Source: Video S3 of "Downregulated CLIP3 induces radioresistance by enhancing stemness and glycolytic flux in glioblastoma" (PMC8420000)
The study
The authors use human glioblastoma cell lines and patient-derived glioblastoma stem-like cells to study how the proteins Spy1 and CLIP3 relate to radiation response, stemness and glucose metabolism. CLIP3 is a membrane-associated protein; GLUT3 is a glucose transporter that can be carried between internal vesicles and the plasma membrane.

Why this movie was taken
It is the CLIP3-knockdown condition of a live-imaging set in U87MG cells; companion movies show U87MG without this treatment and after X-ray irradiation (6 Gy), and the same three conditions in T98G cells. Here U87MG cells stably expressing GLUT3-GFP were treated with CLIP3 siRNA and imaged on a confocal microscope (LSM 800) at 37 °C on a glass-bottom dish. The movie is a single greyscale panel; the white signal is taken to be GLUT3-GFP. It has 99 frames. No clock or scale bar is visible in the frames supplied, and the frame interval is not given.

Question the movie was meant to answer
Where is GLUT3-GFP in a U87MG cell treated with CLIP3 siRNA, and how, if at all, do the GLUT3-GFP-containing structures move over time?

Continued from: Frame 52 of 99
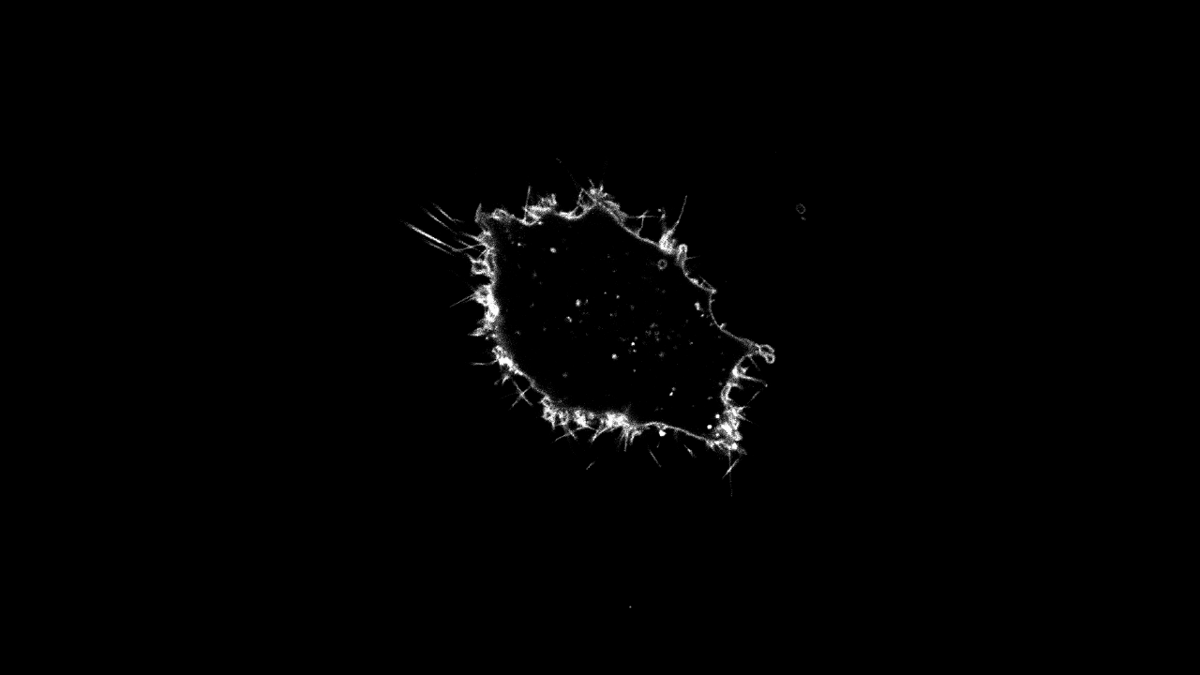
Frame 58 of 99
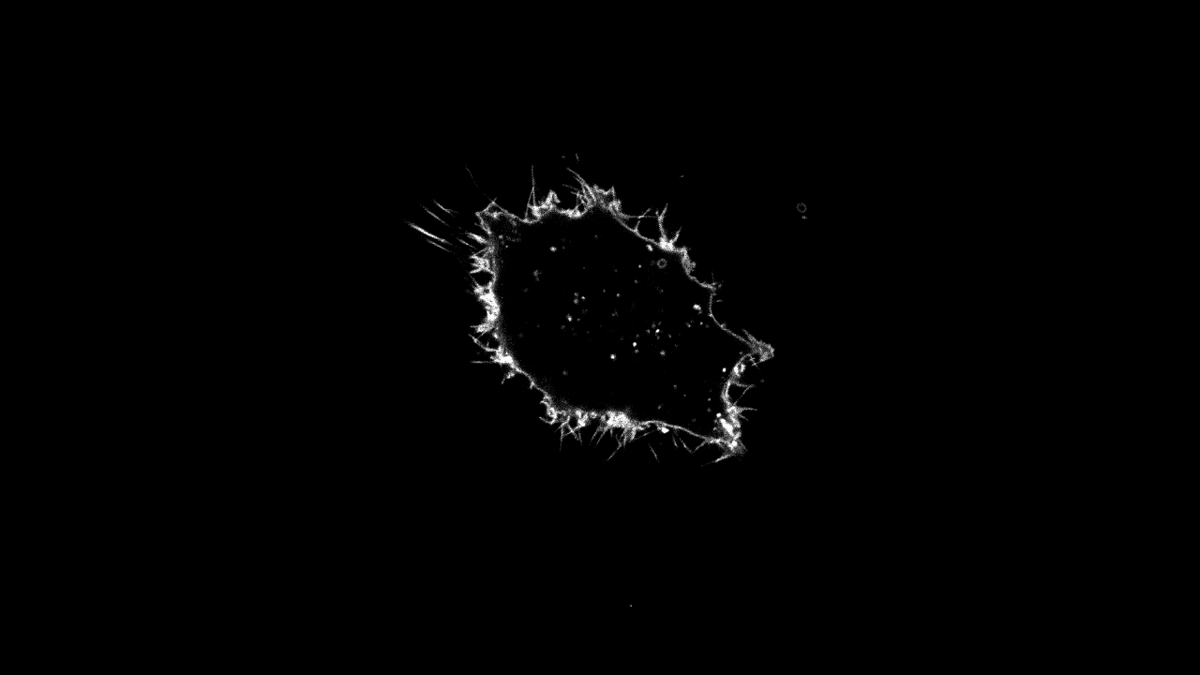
The cell now holds its presumed macropinosome still. The closed GLUT3-lined circle beneath the upper-right margin keeps nearly the same size and position from frame 52 to 58, while the ruffle beside it refolds. That strengthens the case for a compartment separate from the ruffle, but it neither shrinks nor moves inward, so tethering is likely and a neck above or below the section remains possible.

At the right corner, actin-driven remodelling probably undoes the two loops: they close into a knob by frame 54, then spread into a feathery tuft by frame 58, without uptake.

Most internal GLUT3 carriers stay confined. A compact spot in the left-central cytoplasm separates into a small, dimmer group, consistent with endosomes undocking or tubulating. Behind the right margin, the elongated carrier remains stalled short of the edge. A brighter punctum appears under the upper-right margin in frame 58, through arrival, internalisation or focus. Delivery is still unproven.

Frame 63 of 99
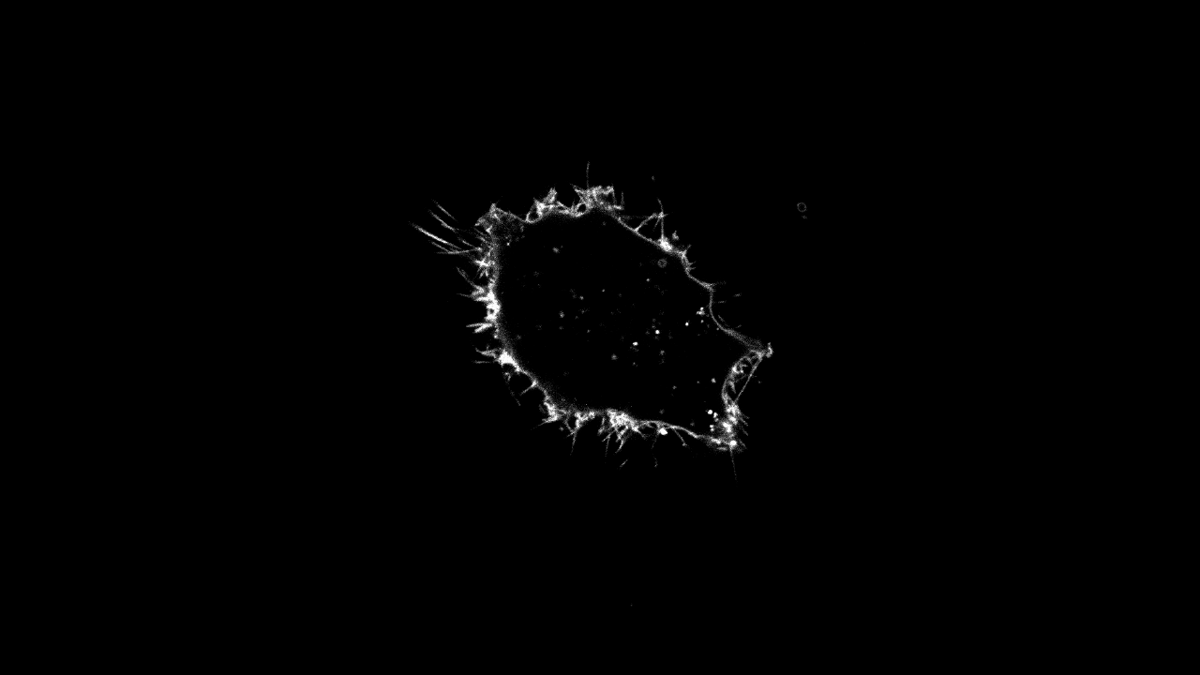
The cell now loosens two clusters of GLUT3 carriers near its right side. Behind the right margin, the stalled elongated carrier resolves by frame 60 into several puncta that spread inward, consistent with undocking or tubule breakup. Behind the lower-right tip, separate bright puncta appear farther from the edge from frame 60 and stay there. Inward motor transport or recent endocytosis could explain this, though carriers entering focus would look similar; neither cluster inserts into the membrane. The central carriers stay put, while many left-central ones dim together, which suggests focus drift rather than delivery.

At the right corner, the feathery tuft narrows to a point as a long, thin process spans the concave edge toward the lower-right tip from frame 60, probably a filopodium or retraction fibre under tension.

The presumed macropinosome remains static and unshrunken. A similar ring lies outside the cell, so I now hold that identification less firmly: an extracellular vesicle above or below the cell is also possible.

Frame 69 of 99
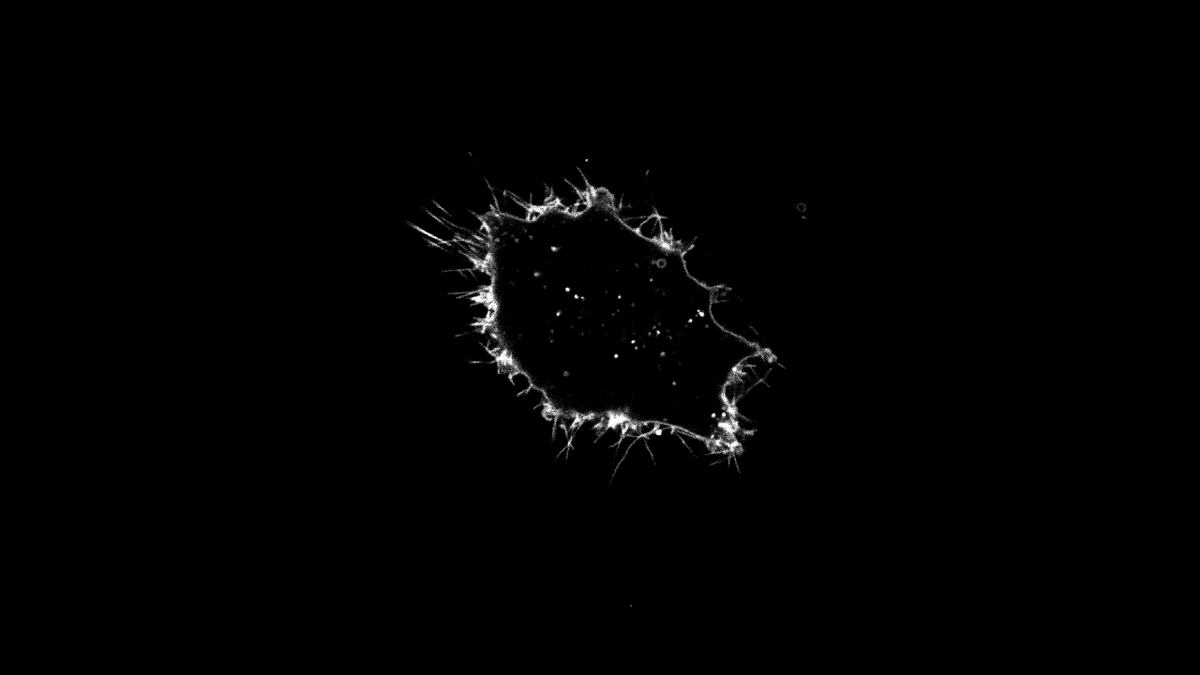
The cell brings no clear wave of GLUT3 to its surface here. Left-central carriers dimmed last time brighten again from frame 66, several near their old sites, which supports focus drift over delivery. Drift may not explain everything: the brightest central spots become smaller, separate puncta by frame 69, consistent with undocking or tubule breakup.

Behind the right margin, the loosened group draws back into a brighter spot by frames 68 and 69, so its dispersal was reversible, probably through repeated docking. Carriers behind the lower-right tip crowd closer to the edge, without visible insertion. Near the upper-left corner, a punctum holds through frame 66; a similar one appears farther inward only in frame 67, either a fast motor run or another carrier.

At the surface, a long filopodium lengthens from the lower margin, and part of the upper ruffle rounds into an attached loop. The thin process spanning the right concavity bows and kinks, suggesting lost tension. The presumed macropinosome stays put, its identity unresolved.

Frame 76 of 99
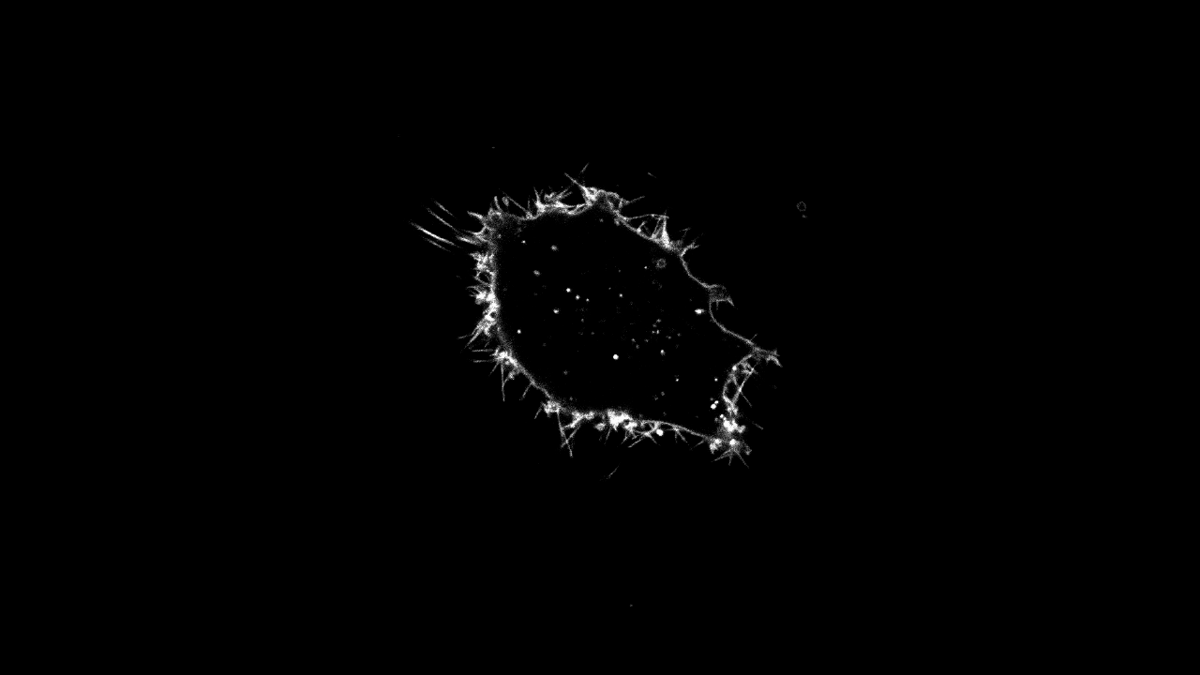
The cell keeps its surface-rich GLUT3 pattern, with most internal carriers held in place. One bright punctum in the lower central cytoplasm recovers in frame 70 from a brief dip and then holds steady, while smaller neighbours fade. No neighbour is seen to approach it, so a focus change is likelier than cargo merging into it. Beside the left margin, a carrier stands out in frames 70 and 71, fades to a faint trace in frames 72 to 75, and is bright again, slightly higher, in frame 76. Such fading and return again shows that loss near the membrane is not proof of fusion.

Behind the right margin, the regrouped carriers tighten into one short, elongated spot, still without insertion. Behind the lower-right tip, puncta lie farther inward by frame 76, consistent with inward transport or fresh carriers entering focus.

The long lower filopodium loses its visible base while a distal piece remains, so it probably tilted or broke rather than simply retracted. The thin process across the right concavity settles toward the edge, probably after losing tension. The presumed macropinosome is unchanged.

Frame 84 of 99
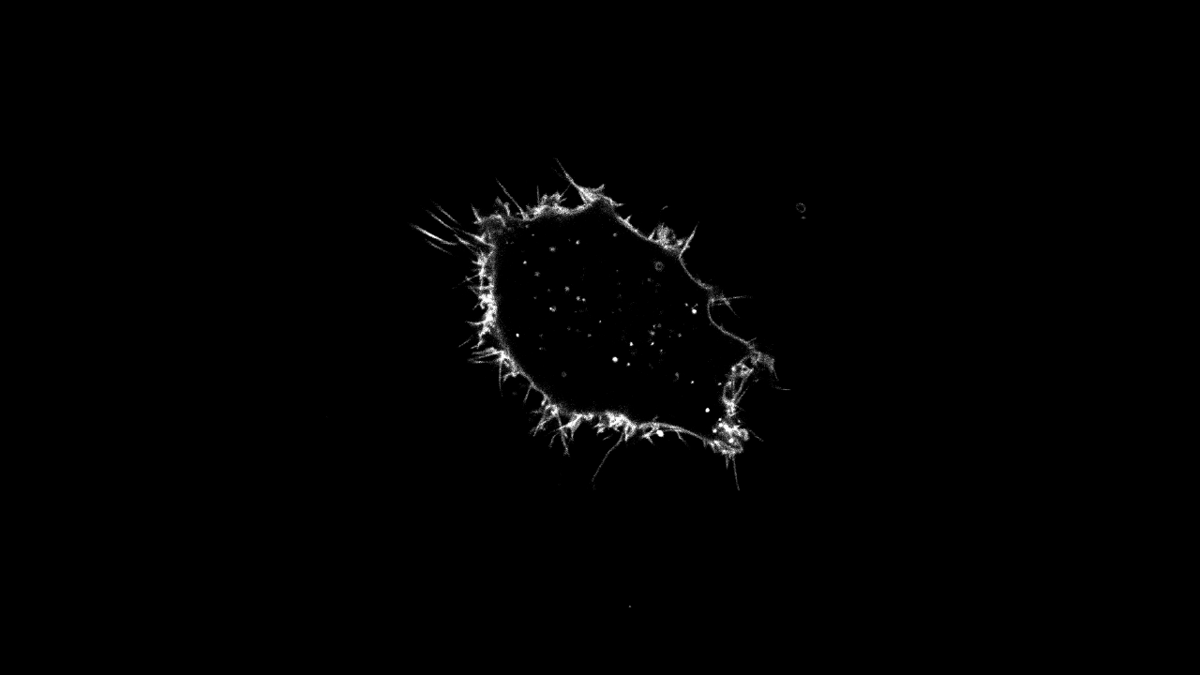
The cell now shows a short inward run of a GLUT3 carrier. Several puncta gather behind the upper-left corner from frame 80, and by frames 83 and 84 one appears to step away from the margin while left-central neighbours barely move. An endosome carried by a minus-end-directed motor would do this. The others may be new endocytic vesicles or carriers entering focus.

The presumed macropinosome gains a brief contact. A bright punctum appears at its lower rim in frame 77, lies on the rim in frames 78 and 79, and is gone by frame 80, while the ring loses its dark centre and then regains it. Transient docking, fusion or a vesicle passing above it would look alike, but the ring keeps its size, with no sign of maturation.

Most central carriers stay confined, and the brightest keeps its place. Behind the right margin, the tightened group loosens again from about frame 81, fitting repeated docking and undocking, with no visible insertion.

At the surface, the lower filopodium is continuous with the margin again by frame 80, so its earlier gap was probably tilt rather than the breakage I allowed. Actin probably also drives the right knob's change into thin spikes and the upper-right ruffle's rounding into a tuft.

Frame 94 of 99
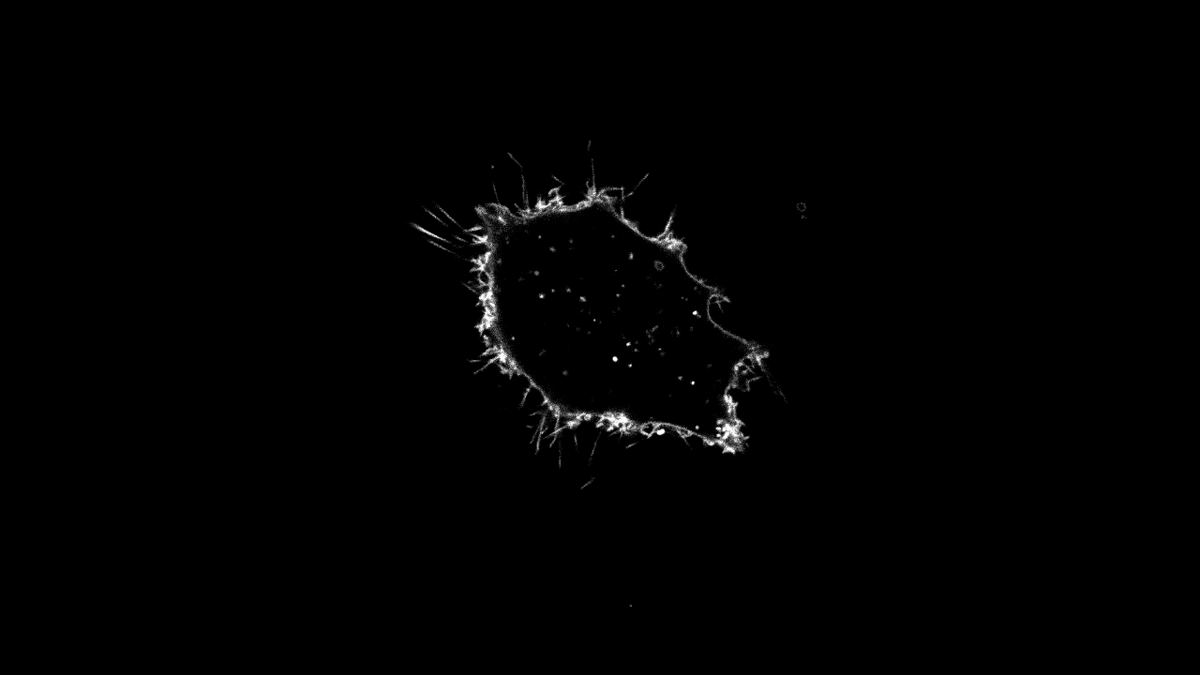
The cell moves one GLUT3 carrier in its clearest sustained run since about frame 34. In the left-central cytoplasm, a punctum that keeps its place through frame 89 advances toward the upper-left corner over frames 90 to 94, slowing toward the end, while its neighbours stay put. That pattern rules out whole-cell drift and suggests a tethered vesicle engaging a microtubule motor, though it remains far from the membrane. The close pair beside it draws into one elongated spot from frame 91, probably by docking.

An irregular GLUT3-bearing compartment brightens beneath the upper-right margin by frame 89, then dims by frame 94 without reaching the surface, so focus may explain both changes. The brightest central carrier and the presumed macropinosome stay fixed.

At the surface, actin probably drives the upper-right tuft's compaction and new long filopodia along the upper margin. The lower filopodium repeatedly loses and regains its base, supporting tilt.

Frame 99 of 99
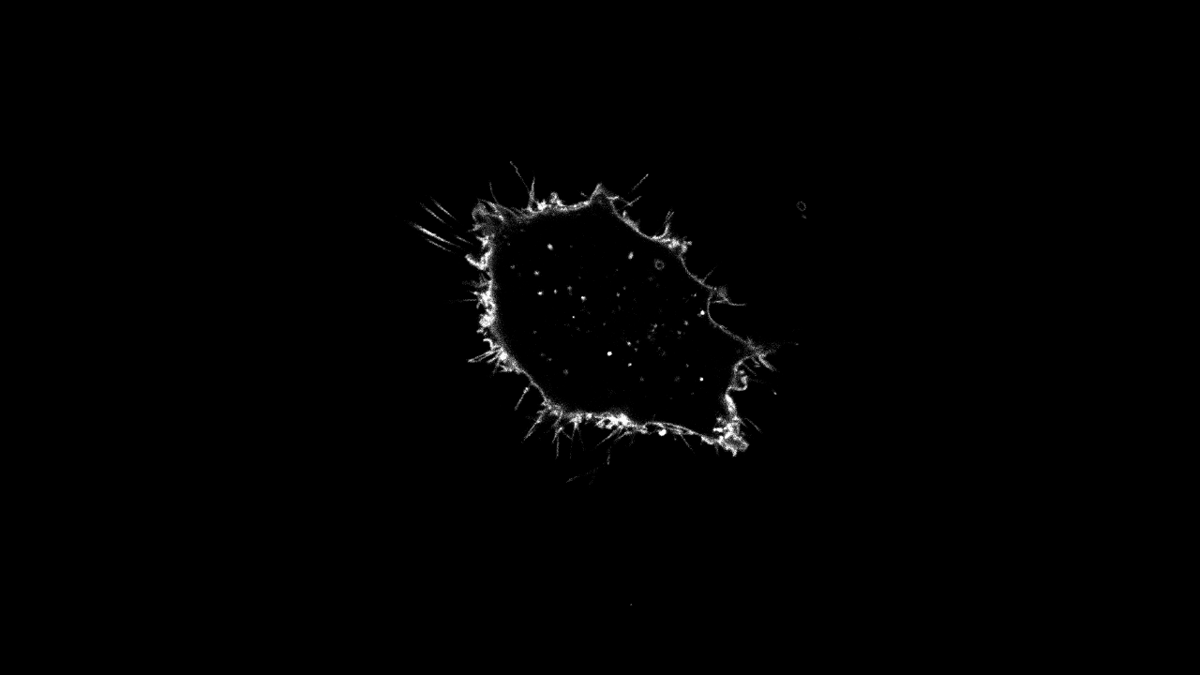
The cell ends with its pattern unchanged: most visible GLUT3 at the surface, and internal carriers mostly confined, with brief independent runs. One carrier steps toward the right concave edge over frames 95 to 97, then stalls just inside it, as motor transport ending in cortical capture would. Above the lower-right tip, a bright punctum lies nearer the margin in frame 98 than in frame 97, either a fast jump or another carrier brightening there. Neither visibly inserts. A punctum shows against the left margin in frames 96 and 97, then disappears without spread, so fusion remains unproven.

The left-central run seen last time slows and stops. The irregular compartment beneath the upper-right margin brightens again from frame 95, so its dimming was probably focus. The brightest central carrier, which I called fixed, now creeps toward the upper left, so its tether is probably loose. The presumed macropinosome stays static and unresolved.

On the lower right side, a membrane fold sharpens into an S-shaped loop that stays attached, probably slack membrane buckling. Filopodia keep turning over, with the tall upper one lost and a thin process extending from the right knob. Whether CLIP3 loss causes this behaviour needs the companion movies.

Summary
GLUT3 supplies glucose only while it sits in the plasma membrane, so its supply depends on the balance between surface and internal pools; in neurons it passes through Rab11 recycling endosomes [PMC4297405]. This U87MG cell keeps most visible GLUT3-GFP at the surface from frame 1 to 99, including in filopodia and ruffles. Actin probably drives their turnover: right-side protrusions curl (19–24), close into knobs (27), then become spiky (34), while smooth concave edges, probably tensioned cortex, persist.

Inside, GLUT3 sits in scattered puncta, probably endosomes or transport vesicles. Most jitter as if tethered, with brief independent runs: toward the upper-left corner (28–34, 90–94), inward (80–84), and toward the right margin (95–97). Microtubule motors probably drive them. Carriers behind the right margin stall (49–58), loosen (60), regroup (68–76) and loosen again (81), suggesting reversible docking. A GLUT3-lined ring hangs from the upper-right ruffle from the first frames, gains a docked punctum (32), separates from the ruffle in frame 50 and stays just inside the margin to the end. Focus changes make many disappearances ambiguous, and no carrier visibly inserts into the outer membrane.

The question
The movie answers where GLUT3 is clearly for one optical section: mainly at the cell surface, with a smaller visible pool in puncta (frames 1, 24, 47, 69, 99). It answers movement partly. Most puncta stay confined, and some make short runs outward (28–34, 90–94, 95–97) or inward (80–84), without collective flow. Neighbours holding still during the left-side runs exclude whole-cell drift. Fusion and net exchange with the surface are not shown, and the ring's separation is the only candidate uptake event; a carrier lost beside the left margin in frame 24 returned in frame 25. The companion untreated and irradiated U87MG cells are also surface-rich, so that pattern alone cannot be credited to CLIP3 loss. Puncta in the three untreated cells are fainter and tend to gather nearer the cell centre, but those in the irradiated cell are widespread as here. One cell, without a clock or scale bar, gives neither speeds nor the effect of knockdown.

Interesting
1. The GLUT3-lined ring stays joined to the upper-right ruffle for about 49 frames, then parts from it within one frame (49–50) and keeps its size to frame 99, with puncta contacting its rim (32–48, 77–79). It could be a stalled cup that sealed into a macropinosome, or an invagination whose neck left the section; a vesicle outside the cell, where a similar ring lies, is less likely given the long attachment. Macrophage macropinosomes shrink as they mature [PMC9203271]; this ring does not. Confidence: high that it persists and parts from the ruffle in this section, moderate on sealing. Test: z-stacks with fluid-phase dextran and a Rab5 marker.

2. Carriers behind the right margin repeatedly loosen and regroup without visible insertion (49–81). The cortex may hold a GLUT3 pool just short of fusion. Confidence: moderate for regrouping, low for a holding step. Test: TIRF imaging with a pH-sensitive GLUT3 tag, with and without actin drugs or CLIP3.

3. Several long upper-left processes keep nearly the same places from frame 1 to 99 while other filopodia turn over. They may be substrate-anchored filopodia or retraction fibres that retain GLUT3. Confidence: high for persistence, low for anchoring. Test: co-image F-actin, an integrin and a general membrane marker, which would also show whether GLUT3 is enriched there.

